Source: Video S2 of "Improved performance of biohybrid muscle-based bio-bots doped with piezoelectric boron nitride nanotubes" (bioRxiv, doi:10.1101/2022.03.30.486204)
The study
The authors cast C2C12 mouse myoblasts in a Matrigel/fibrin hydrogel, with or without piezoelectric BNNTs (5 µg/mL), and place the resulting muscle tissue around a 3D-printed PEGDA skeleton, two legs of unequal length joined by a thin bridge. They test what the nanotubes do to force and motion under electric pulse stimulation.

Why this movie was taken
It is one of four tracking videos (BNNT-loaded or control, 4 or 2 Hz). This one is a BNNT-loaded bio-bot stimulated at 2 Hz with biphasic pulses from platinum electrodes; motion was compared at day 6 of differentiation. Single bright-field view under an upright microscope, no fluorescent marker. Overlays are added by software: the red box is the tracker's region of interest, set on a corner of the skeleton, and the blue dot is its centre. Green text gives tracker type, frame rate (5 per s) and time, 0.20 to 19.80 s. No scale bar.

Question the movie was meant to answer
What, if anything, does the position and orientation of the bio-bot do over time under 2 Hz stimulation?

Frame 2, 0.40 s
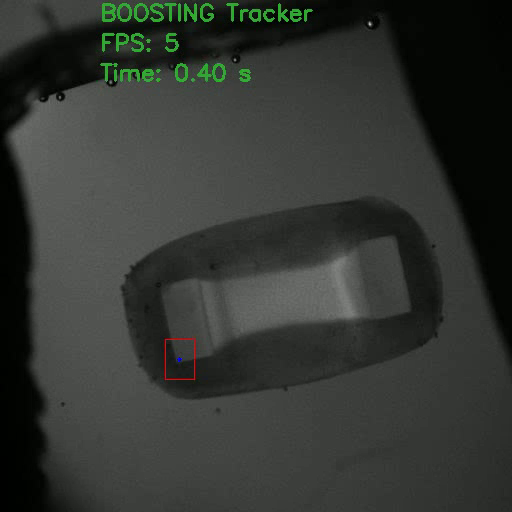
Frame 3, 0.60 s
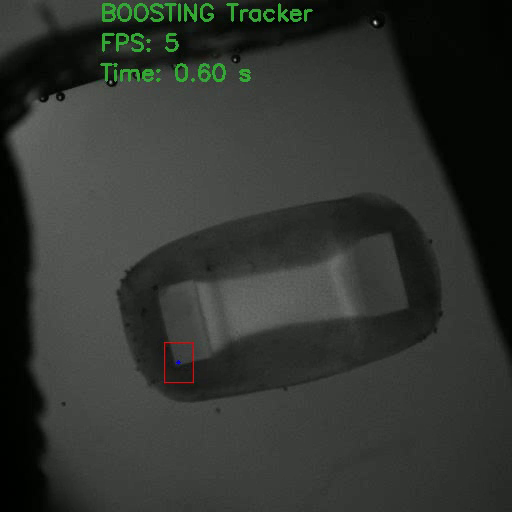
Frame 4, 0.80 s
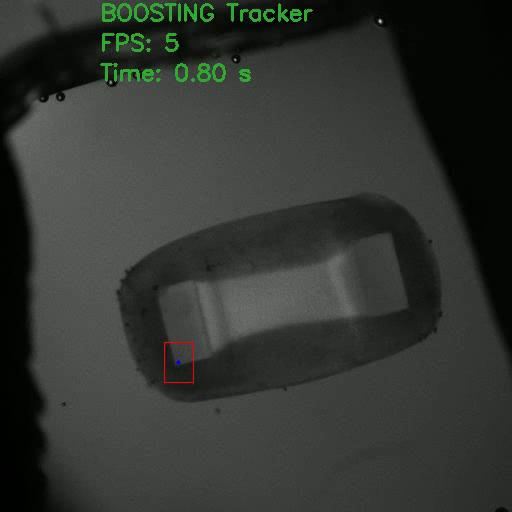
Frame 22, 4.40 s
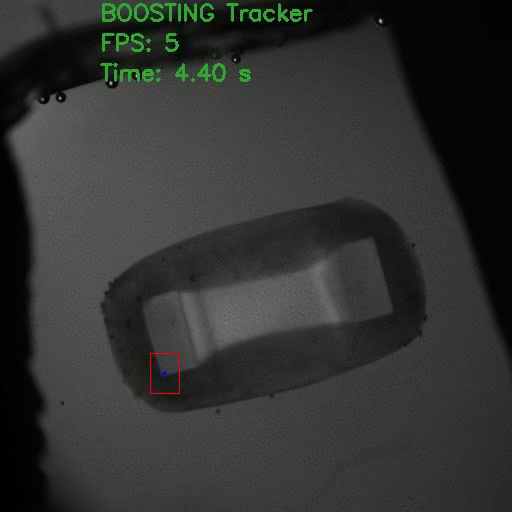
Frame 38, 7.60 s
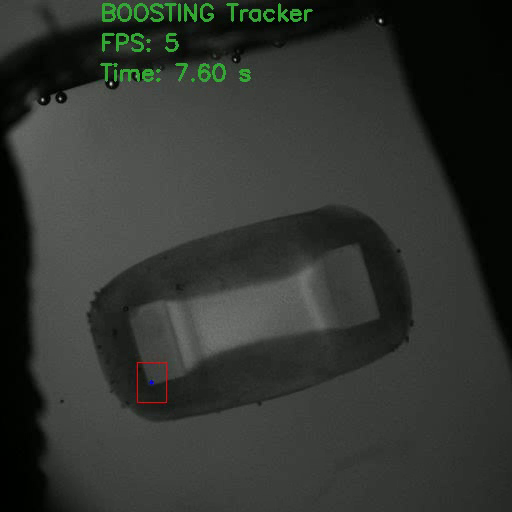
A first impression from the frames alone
Both legs jump forward together while the muscle re-lengthens; the leading leg slips back while it shortens. Seen: when the ring is caught shortened, the leading (narrower) leg has held or slipped back slightly. In the next frame the ring is long again and both legs have moved forward, then stay put. Known: a simple two-anchor crawler with directional grip pulls its rear leg forward during shortening and pushes its front leg forward during re-extension. A joint forward jump of both legs during relaxation does not match that. Inference: elastic recoil of the bridge may tilt, unload or hop the legs so the whole body slides. Leg tilt could also shift the visible leg faces relative to the feet. With about 2.6 frames per beat, part of the jump may belong to an unseen contraction phase.

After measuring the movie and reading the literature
One muscle robot advances mostly as muscle relaxes
In one muscle-powered walker both visible leg tops moved forward together in all 28 frame steps in which the muscle clearly re-lengthened, while a control robot at the same pacing did the reverse (30 of 31 shortening steps); the feet are hidden, and leg tilting with an ordinary two-foot crawl is a likely but untested cause.

First the limits: no movie shows the feet, a pulse marker or a side view, so the cause is untested, and there is one bot per condition.

The observation itself is real. I tracked both leg tops and both ends of the muscle ring against a still dish edge. Both leg tops moved forward in 28 of 28 steps where the ring clearly lengthened, and in 3 of 28 where it shortened. The slip-back is weaker than described: the leading leg went backward in 14 of 28 shortening steps.

Slow filming was the main doubt. Camera and pacing are slightly out of step, so 99 frames sample the whole beat, folding at 1.907 beats per overlay second. The leading leg slips back 0.3 pixels early in shortening, regains it, then gains 1.9 of its 2.5 pixels in relaxation; the trailing leg gains 1.6 of 2.4 there and 0.36 in shortening. This holds with 2 to 7 harmonics and in each half of the movie. An unseen contraction phase therefore does not carry most of the jump.

The interpretation is partly supported. It treats the visible legs as contact points, but Figure 1B puts the feet below the ring, so we see leg tops. The ring ends alternate: the trailing end advances 2.2 pixels in shortening and not in relaxation, the leading end slips 1.4 and then advances 3.4. The two sides of the bridge change brightness in opposite directions with ring length, as bending would give. I infer tilting legs on a two-anchor crawler with a slipping front foot, about 65% likely. Against it, the trailing end still moved forward in 11 of 28 lengthening steps, and a brief hop or ring deformation is not excluded.

The other movies limit the claim. The 2 Hz control reverses it: both leg tops forward in 30 of 31 shortening and 2 of 29 lengthening steps, with back-slip in relaxation, and its trailing end also slides back. The 4 Hz control has the same sign as this movie, 50 of 50 lengthening steps for one leg, but only four phases; the 4 Hz nanotube movie was not testable. Relaxation-driven motion is thus not general to these walkers, and nothing here links it to nanotubes.

The preprint attributes motion to unequal leg friction and fits a speed to one tracked corner; I found no within-beat analysis in the text read, Figures 1, 4 and S5, or the supplement. The nearest paper opened, PMC9417571, says backbone bending alters foot contact and friction. The founding walker paper was unreadable. I call this a new case of a known kind; side-view filming above 100 frames per second would decide the mechanism.

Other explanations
1. Elastic recoil tilts, unloads or hops the legs so the whole body slides (reader), about 17%. For: both leg tops forward in 28/28 lengthening steps; trailing ring end also forward in 11/28. Against: over the folded relaxation the trailing end does not advance (-0.29 [-0.68,0.08]); S4 reverses the phase. Elastic return of the bridge is probably part of any model; brief unloading is not excluded.
2. Ring ends deform on the legs and the alternation is only apparent, about 10%. Against: coincident opposite bridge shading. Needs foot imaging.
3. Unseen contraction phase carries the jump, about 3%. Against: every phase bin is filled and relaxation carries the larger share with 2-7 harmonics and in both halves.
4. Alias or time reversal, about 3%. 1.907 could be 3.093 reversed; nominal 2 Hz, fast-down slow-up twitch and S4's independent 1.868 argue against. No pulse marker exists.
5. Drift, flow or tracking artefact, about 2%. Dish edge still in x; surface bubbles jitter, so some fluid motion exists.

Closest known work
Nearest opened: PMC9417571 (passages), muscle-ring walkers with unequal legs moving toward the longer leg; large passive force bends the backbone and changes foot contact angle and friction. Left as new: where in the beat the body moves, and that S2 and S4 differ in this.
Source preprint (opened): same movie, friction mechanism stated, beat not resolved.
PMC13658790 (passages): bilayer actuator bends on contraction and returns through relaxation and scaffold elasticity; walking version; no two-leg phase in the passages read.
PMC4551975 (passages): two-legged electro-driven hydrogel walker on a ratchet plate; no muscle.
PMC5476614: opened, no match for friction, walking, stroke or relax.
Not readable or not opened: Cvetkovic 2014 (PMC4104884, number from memory, not in collection), Raman 2016, Pagan-Diaz 2018, Wang 2021. These may hold cycle-resolved simulations, so absence in print is not established.

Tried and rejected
Fold at exactly 2.0 per overlay second: fails (0.907). Bridge patch dropped as a position marker: minimum correlation 0.85 and biased by shading. Yaw within a beat: 0.54 deg range against 0.17 deg residual, not interpreted; the bot also turned about 8.5 deg over the movie. Surface bubbles as static references: they jitter. S1: leg-ring correlations 0.26 and 0.13, no clear fold. S3: sign only. Ripples in folded curves come from the harmonic fit. Measurements against my reading: trailing ring end forward in 11/28 lengthening steps; lead leg slips back in only 14/28 shortening steps; S4 trailing end slides back in relaxation, its leading ring end creeps forward in all phases (+0.42, +0.63, +0.69) and its leg tops do approach each other.

